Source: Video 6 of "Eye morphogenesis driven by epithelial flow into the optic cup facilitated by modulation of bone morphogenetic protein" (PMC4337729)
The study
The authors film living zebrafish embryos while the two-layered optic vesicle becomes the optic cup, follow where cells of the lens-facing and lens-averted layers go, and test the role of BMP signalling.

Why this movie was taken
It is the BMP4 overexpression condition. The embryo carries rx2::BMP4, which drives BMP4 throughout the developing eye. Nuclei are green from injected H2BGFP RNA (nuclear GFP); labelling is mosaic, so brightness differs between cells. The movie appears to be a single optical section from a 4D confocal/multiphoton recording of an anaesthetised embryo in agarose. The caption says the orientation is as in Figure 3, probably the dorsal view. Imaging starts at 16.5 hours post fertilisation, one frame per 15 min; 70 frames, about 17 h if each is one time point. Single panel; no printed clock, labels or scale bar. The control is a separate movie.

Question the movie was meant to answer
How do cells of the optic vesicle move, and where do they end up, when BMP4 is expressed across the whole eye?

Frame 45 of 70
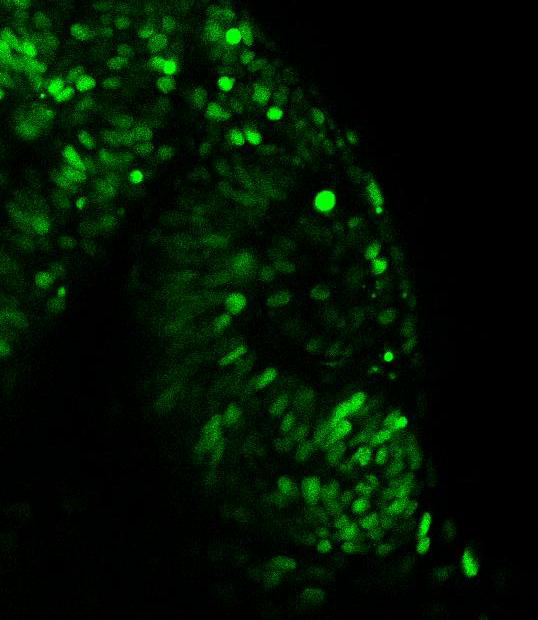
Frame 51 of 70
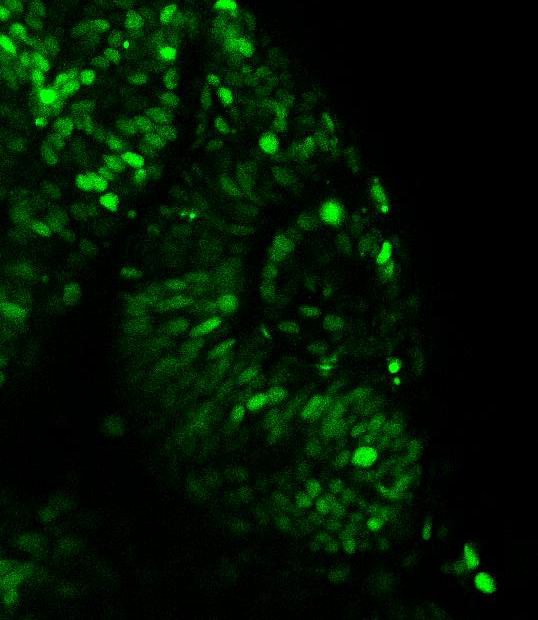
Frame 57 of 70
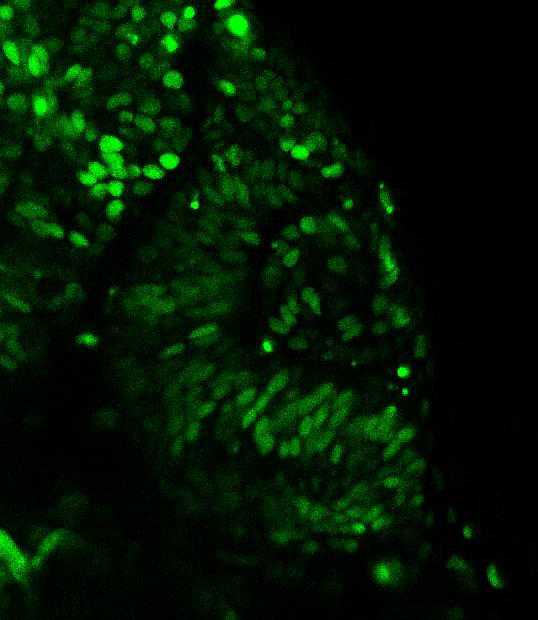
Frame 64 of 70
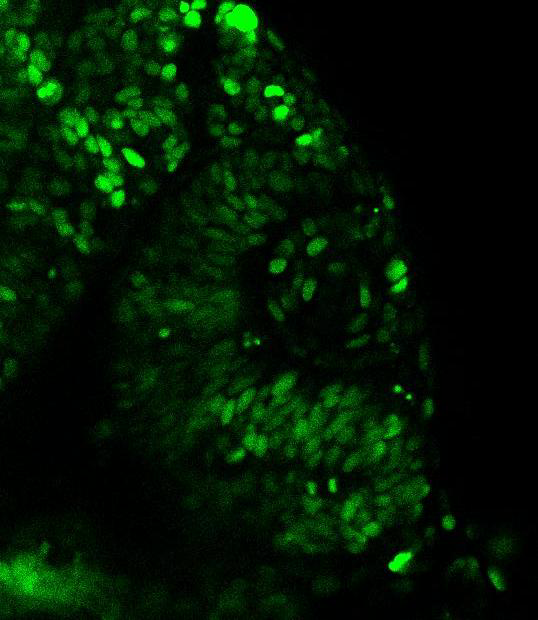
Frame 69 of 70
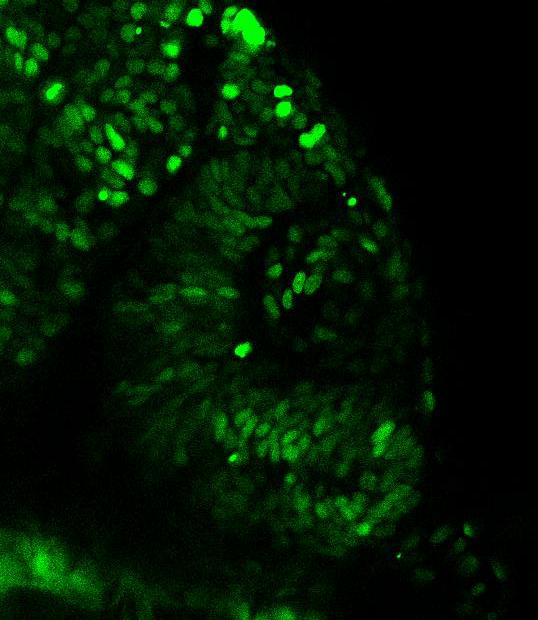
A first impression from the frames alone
Lens-averted cells persist as a thick fold joined to the retina at the rim. Seen: a rounded group several nuclei deep stays behind the distal retina for about four hours, continuous with it around the rim. It neither empties into the cup nor flattens, while a cup encloses the lens. Inference: rim flow stalls locally while bending continues, which would make the two processes separable. The stall is the result the experiment was designed to test, so the newer point is that the fold stays epithelium-like. Cell origin is untracked in one section.

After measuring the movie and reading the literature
Back-layer eye tissue fails to enter cup
In a fish eye flooded with the signal BMP4, a thick sheet of cells stays folded behind the retina instead of being taken into the cup, which is the result the source paper already reports.

First, what was not tested: cells of the fold were not tracked from the back layer, bending was not measured, and fate was not followed in this embryo. One figure with rx2::BMP4 embryos (Fig 6-supp 4) was read only as a caption, and Video 10 was not opened.

During normal eye formation much of the back layer of the optic vesicle rolls round the rim and becomes retina. The first reader saw that in a BMP4-flooded eye a thick group of cells stays behind the temporal retina for four hours while a cup forms, and proposed that rolling-in stalls while bending continues.

The observation holds in this one embryo. A nucleus-poor band separates retina from a mass 57-76 px thick in 14 of 15 strip measurements across frames 53-69. At x=330 it is as thick at frame 69 as at frame 29. It joins the retina round the rim, and drift or splicing does not explain it. A second layer persists in 3 of 3 rx2::BMP4 movies seen and in 0 of 3 controls, by eye. Strip depth alone does not separate the conditions, since late control strips also find valleys.

That the mass is an epithelium is seen best in Video 7, where labelled columnar cells meet the retina along a cleft. In the present movie, two clear division pairs at the band fit an apical cleft but cannot be assigned to a layer.

The stall is weaker in my measurements. Late motion in the fold is near zero, but so it is in the control at the same age. Early rim motion, 31-35 px/h in frames 9-17, is like the control; later slowing is suggested with wide errors, no matched scale and vesicle elongation mixed in. These speeds neither prove nor exclude arrest; the persisting layer is the stronger evidence. Separability of bending and flow is untested here.

None of the central claim is new. The source paper says of Videos 6 and 7 that lens-averted cells remained in the prospective pigment-epithelium domain. It draws the border on this recording in Fig 5F, places the folded temporal retina on a basal membrane, and shows vsx1 and vsx2 in the folded epithelium. A 2019 study attributes cup shape under bmp4 to bending because flow was arrested. A 2017 study got temporal ectopic epithelium by slowing rim migration, with basal contractility almost spared in one condition.

Verdict: real, an epithelium-like fold as described, and already the paper's own result.

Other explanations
1. Oblique cut through an ordinary thick rim: about 6%. For: a single section. Against: a second columnar layer in two orientations in Videos 7 and 9, outlined by the authors at proximal and distal levels.
2. Delay, with later emptying: about 3%. For: controls also have two layers earlier, and slow movement is not excluded. Against: no thinning from frame 29 to 69 at x=330, and a folded retina in hatchlings of other fish. Late stillness does not count against it, since the finished control is also still.
3. Pigment epithelium changing fate, or overgrowth by division, as the main cause: about 5%. For: divisions are present and fate was not followed. Against: already thick at frame 29 with no thin stage seen, and the paper argues for morphogenetic failure.
4. Mesenchyme heaped behind the eye: about 1%. Against: continuity round the rim and rx2::GFPcaax label in the matching layer.

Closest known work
Nearest: PMC4337729 (opened; the source), same movie, fold, proposed cause and fate. What is left as new: only the thickness and speed numbers and two division positions, none a new finding.
PMC5380436 (opened, passages; 2017): laminin, opo or ezrin knockdown slows rim cells and leaves epithelium outside the cup at the temporal side, vsx2-positive; rim migration continues when basal actomyosin is reduced, and basal actomyosin is nearly normal in ezrin morphants. Differs: not BMP4. Its opo result disagrees with the source's remark that opo has no ectopic neuroretina.
PMC6395882 (opened, passages; 2019): induced bmp4 gives ectopic putative neuroretina and stuck lens-averted tissue; cup shape attributed to bending because flow was arrested. Nearly the reader's inference in print. Differs: mainly heat shock, though it revisits rx2-driven BMP4.
PMC5110244 (opened, passages; 2016): divisions are apical throughout normal folding; constriction and rolling-in overlap but are staggered. No BMP4.
PMC8530511 (abstract only).

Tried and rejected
Dense optical flow returned nothing; replaced by patch matching. A long control strip picked up the lens gap, so strips were shortened. Even so, late control strips find valleys between retinal nuclei (depth 0.22-0.59 at x=300 and 340, frames 78-100), so strip depth does not by itself separate BMP4 from control; absence of the fold in controls is judged by eye. The x=260 strip was unreliable. Late stillness was dropped as evidence of a stall because the age-matched control is also still.

